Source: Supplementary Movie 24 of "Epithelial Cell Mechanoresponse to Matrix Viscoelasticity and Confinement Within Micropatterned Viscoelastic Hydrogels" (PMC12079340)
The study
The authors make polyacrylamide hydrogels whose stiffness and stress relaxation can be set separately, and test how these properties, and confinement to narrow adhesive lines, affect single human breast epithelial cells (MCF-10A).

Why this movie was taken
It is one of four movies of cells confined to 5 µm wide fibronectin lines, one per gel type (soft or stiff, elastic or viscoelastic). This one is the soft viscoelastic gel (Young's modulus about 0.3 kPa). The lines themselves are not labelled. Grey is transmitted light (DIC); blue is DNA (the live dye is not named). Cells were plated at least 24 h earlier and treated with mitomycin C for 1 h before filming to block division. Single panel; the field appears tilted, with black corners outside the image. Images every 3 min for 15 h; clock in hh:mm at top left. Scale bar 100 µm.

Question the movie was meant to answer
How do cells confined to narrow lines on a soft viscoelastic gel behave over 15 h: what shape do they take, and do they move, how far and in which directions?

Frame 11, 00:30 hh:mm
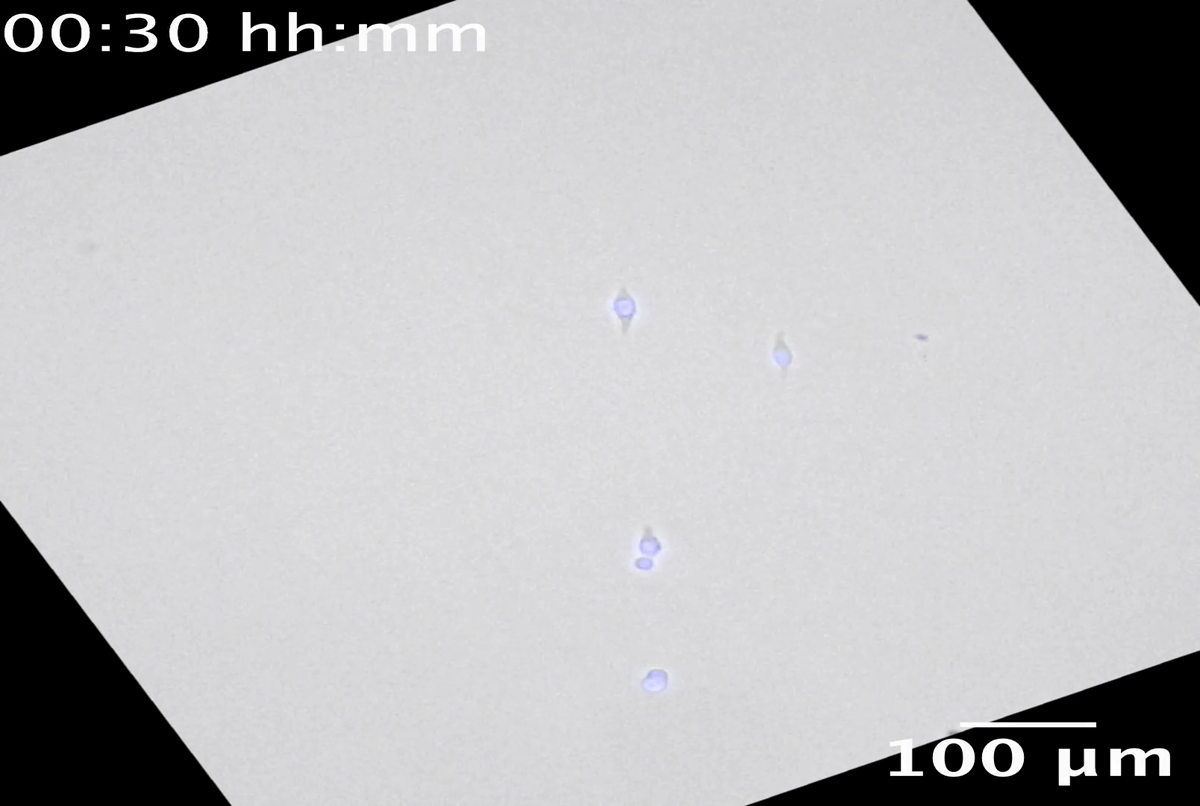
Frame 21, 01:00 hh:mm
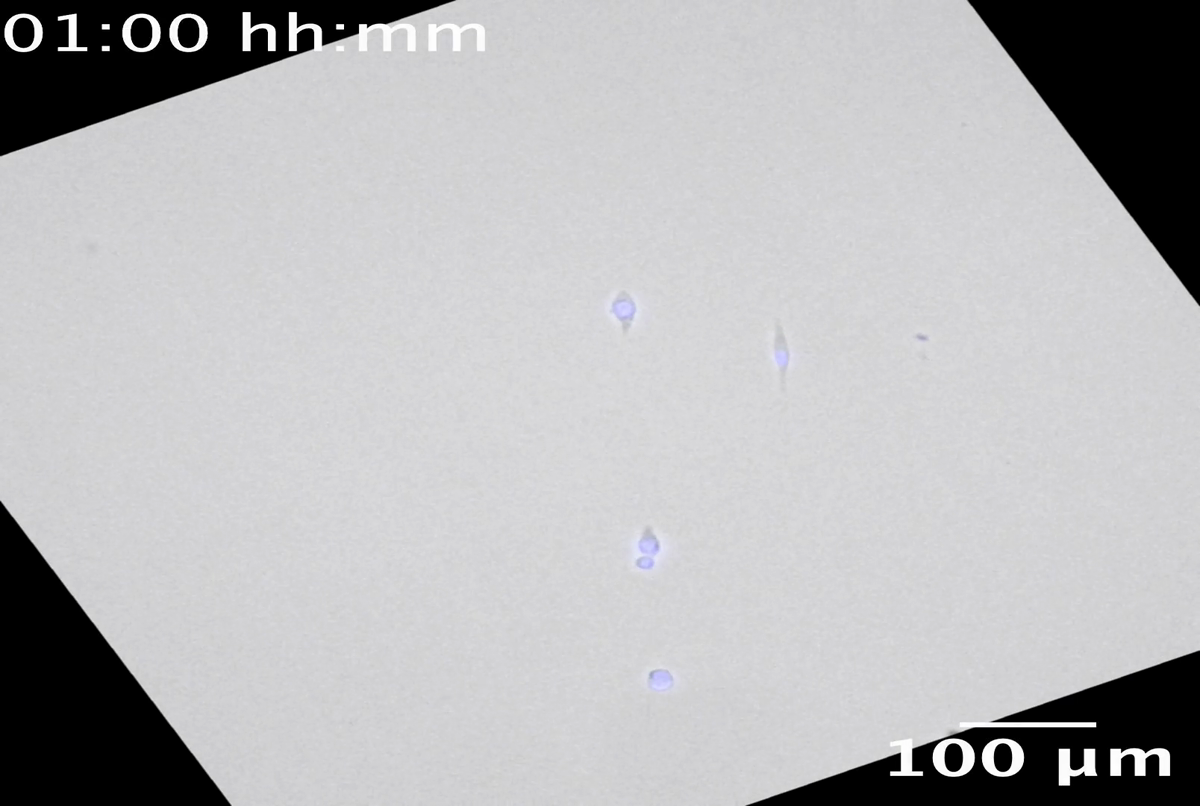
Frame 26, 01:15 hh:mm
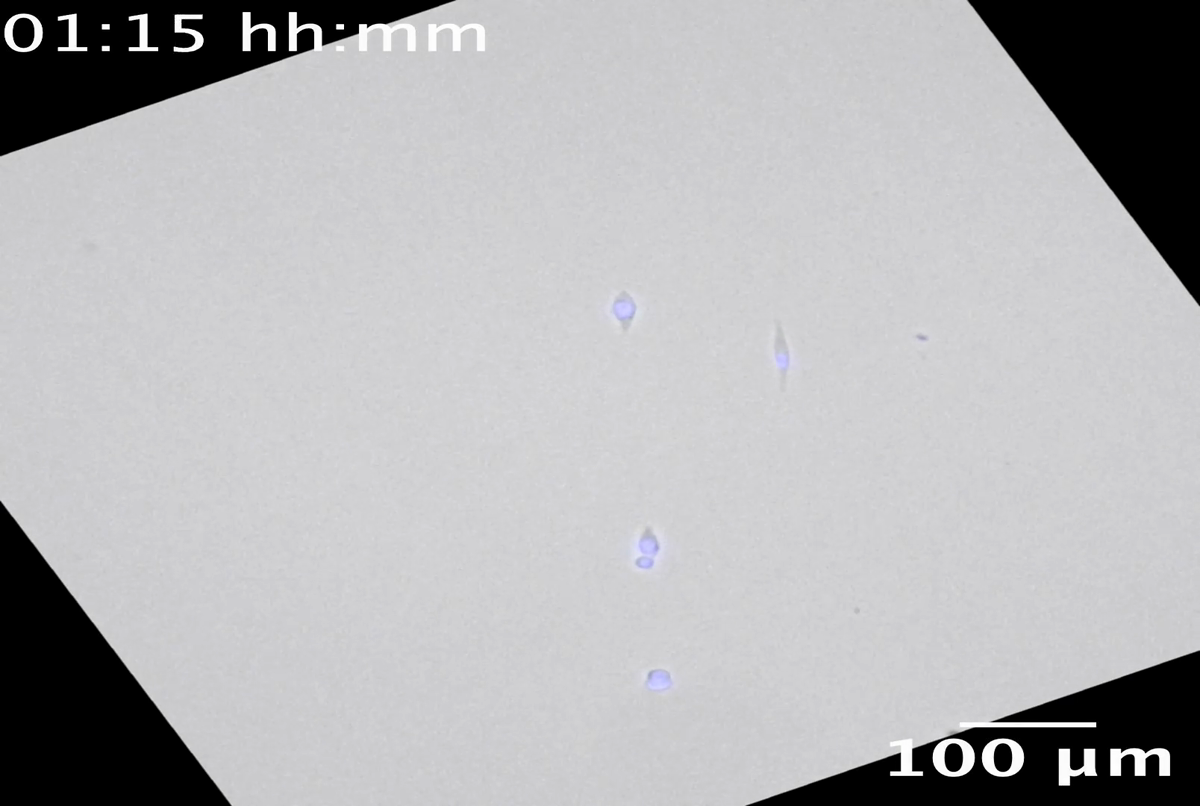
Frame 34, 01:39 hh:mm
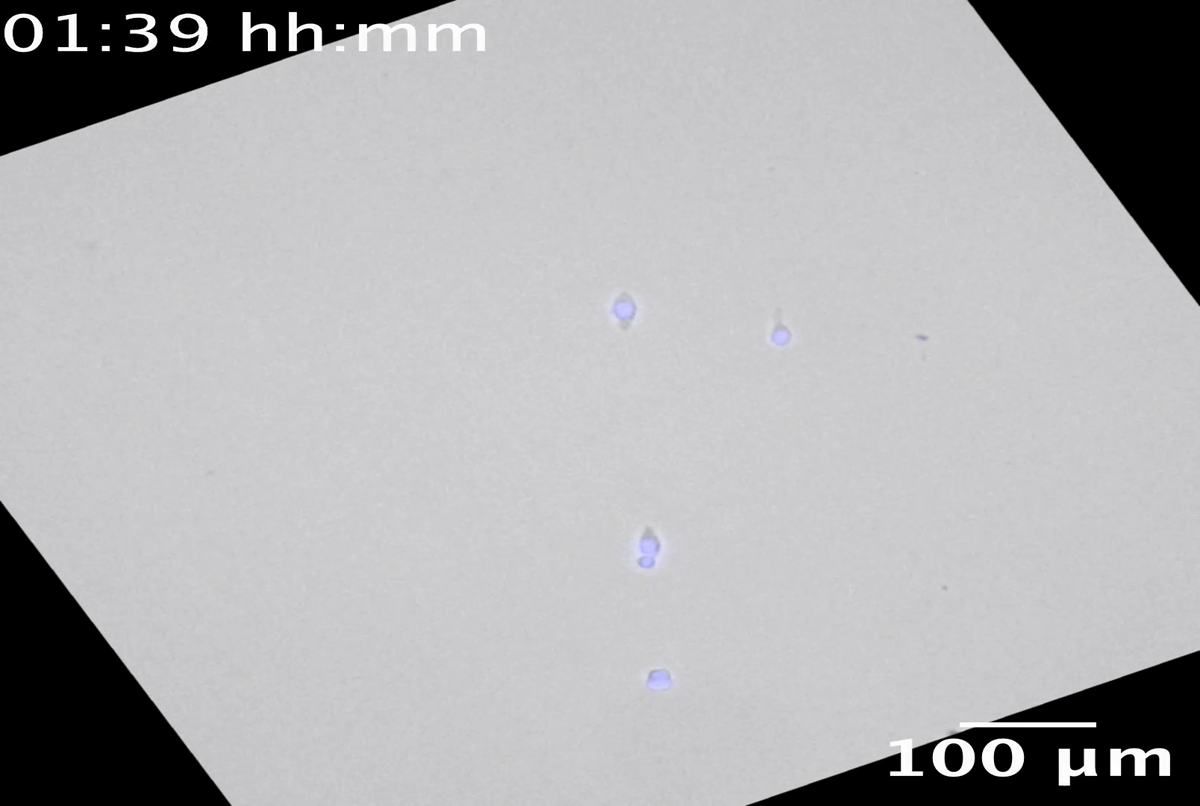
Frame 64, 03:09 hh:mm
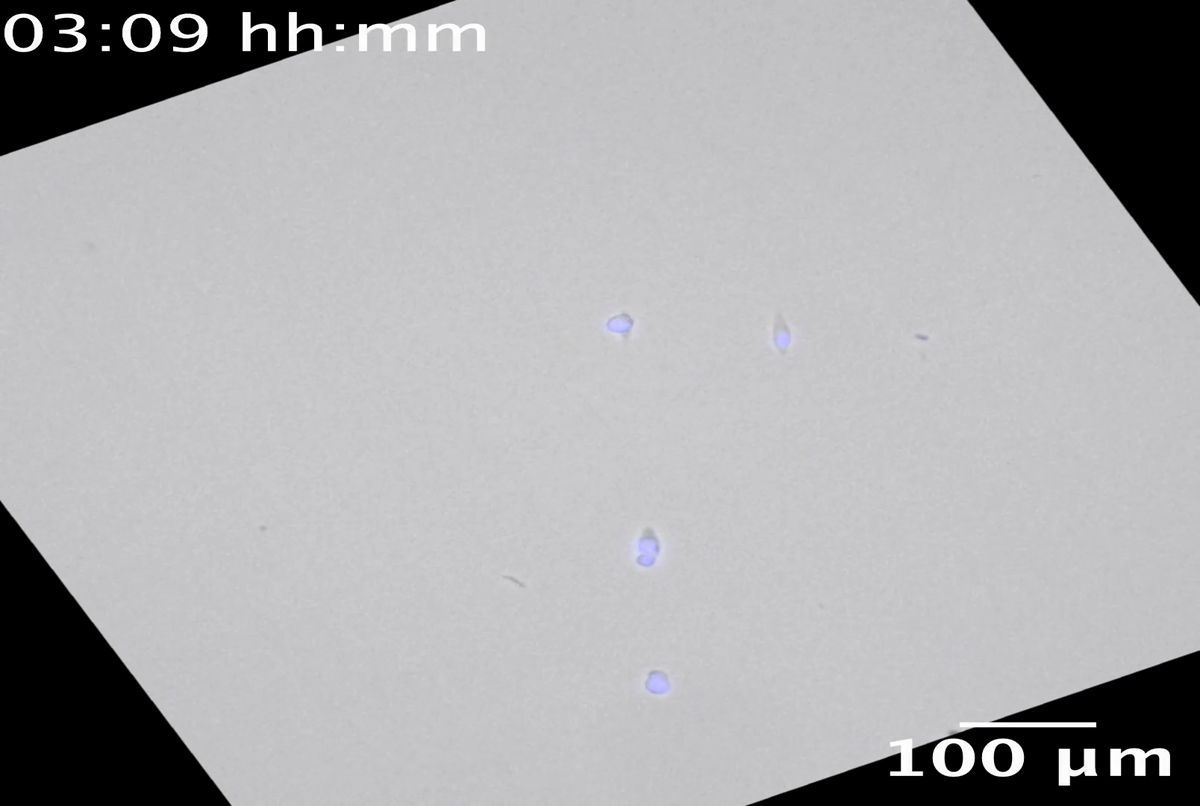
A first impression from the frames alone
The motile cell's nucleus seems to move in similar steps of about 20 µm and to return to the same two stops. Seen: the notes give successive nuclear moves of about 18, 22, 19, 17, 20 and 19 µm. On the contact sheets, measured against the fixed speck, the nucleus sits at nearly the same place at 01:39, 03:00 and 05:06, and stays within a few micrometres of it until 15:00. At 00:30, 02:06 and 04:48 it sits at a second place about 20 µm away. Competing ends on a uniform line should give variable stops. Inference: the cell may be moving between fixed grip sites, such as patches of denser fibronectin, matrix it deposited itself, or gel it deformed earlier that has not recovered. Alternatively, one cell length sets the step. Six moves by one cell, read at coarse resolution, could match by chance.

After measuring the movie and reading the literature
A cell shuttles on a line, then settles
One breast cell on a narrow sticky line over a very soft gel made several back-and-forth swings of roughly 20 to 28 micrometres in its first five hours, then made smaller ones and settled, and whether its repeated turning places are fixed sites or chance cannot be decided from this one cell.

The tests this claim needs are missing or inconclusive. There is one cell with repeated swings, no label on the line, no beads in the gel, and no repeat in the three other line movies opened (where most cells reversed too rarely to tell).

The motion itself is real. Relative to a speck that does not move, the nucleus made six moves of 20, 28, 22, 23, 25 and 20 µm in the first five hours, omitting one 4 µm dip. Lengths include an inferred correction for a 1.49-fold vertical squash. The nucleus was within 3-4 µm of one place at 01:39, 03:00 and 05:06, and of another at 00:30, 02:06 and 04:48. Its positions between frames 7 and 125 form two clusters, which 1.3% of surrogates matched.

Stronger readings do not hold up. The lower turns are 7 µm apart (-27, -20, -22) and that region is then abandoned; later swings are about 5-13 µm, and the cell settles near the upper end. Whether the swings are unusually even depends on the starting turn: p is 0.013 or 0.049, and for both stops 0.025 or 0.11.

I first took the upper turning point as a fixed limit. Counting swings over 6-8 µm, five of five upper turns lie within 3.5 µm (p about 0.005). But counting swings over 4 µm brings in an upper turn at -23 and p becomes 0.95; stopping at frame 126 leaves three turns and p=0.11. The visible upper tip reached +17.5 µm in the first hour and never passed +23 µm, which fits a limit, but I have no null for it. I therefore put a one-sided limit at about 30%.

The likelier reading, about 55%, is ordinary back-and-forth motion on a line, with the cell's two ends competing and its length loosely setting the swing. The cell shortens as the swings shrink; this parallel is seen, the cause is not tested.

The authors already say cells on soft gels oscillate around their centre of mass, and Fig. 4h probably shows this very nucleus turned through 180 degrees. Figs S4 and S12 could not be displayed; their captions were read. The nearest opened paper describes MDCK cells oscillating between virtual walls that move apart; here, in one cell, the swings shrink. Spontaneous change from oscillating to steady states on lanes is established. This is a modest single-cell example of known behaviour; labelled fibronectin and many more reversals would decide it.

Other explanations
1. One-sided limit at the top, such as a stamp flaw, weak fibronectin or line end (about 30%). For: 5 of 5 upper turns within 3.5 µm (6-8 µm thresholds); the visible upper tip reached +17.5 µm by f20 and later peaked at +19 to +23 µm, never beyond, in 15 h. Against: a 4 µm threshold adds an upper turn at -23.0 and p rises to 0.95; three turns alone give p=0.11; no barrier seen; line unlabelled; the tip limit has no null of its own.
2. Two fixed grip patches (about 7%). For: two position clusters in f7-125. Against: the lower site is not used after f103 and its turns differ by up to 7 µm.
3. Self-laid matrix or unrecovered gel deformation (about 6%). For: footprint memory is published in MDCK. Against: there amplitude grows; here it shrinks. No beads or matrix stain, so untestable.
4. Artefact (about 2%): drift excluded by the fixed speck; the vertical squash changes absolute lengths only.

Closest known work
Nearest opened: PMC8257581 (passages; Nat Commun 2021): mitomycin-treated MDCK cells on fibronectin lines oscillate from about 20 µm amplitude as if between two 'virtual reflecting walls', attributed to self-laid footprints. Same: epithelial cell, fibronectin line, about 20 µm swings, position-linked reversals. Differs: their amplitude grows; here, in one cell, it falls and motion stops. The same paper reports RPE1 oscillation without amplitude growth. What is left as new: only a single-cell example of shrinking swings on a soft viscoelastic gel.
PMC11062138 (passages; review): oscillating and steady spread states, spontaneous transitions between them, and turning at ends of short lanes. It covers both leading explanations.
PMC12392504 (abstract only): MCF10A on printed two-state patterns are bistable with noise-driven hopping; there the two sites are printed.
PMC6941913 (Hennig 2020, stick-slip on lines): could not be opened; known only through citations.

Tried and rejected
My first reading, a fixed upper turning point as the likeliest cause, was lowered from 55% to 30% after the threshold and window test. Also rejected: drift; one constant step through the motile phase; three position peaks; two equally fixed stops; a roughly 33 min rhythm around 05:50-07:00, with only three nuclear peaks and autocorrelation about 0.5. The tip detector gives false low tips around f90-97, so only maxima and medians are used. The -30.4 'lower turn' in some fits is just the start of the window during the first upward move, not a reversal.

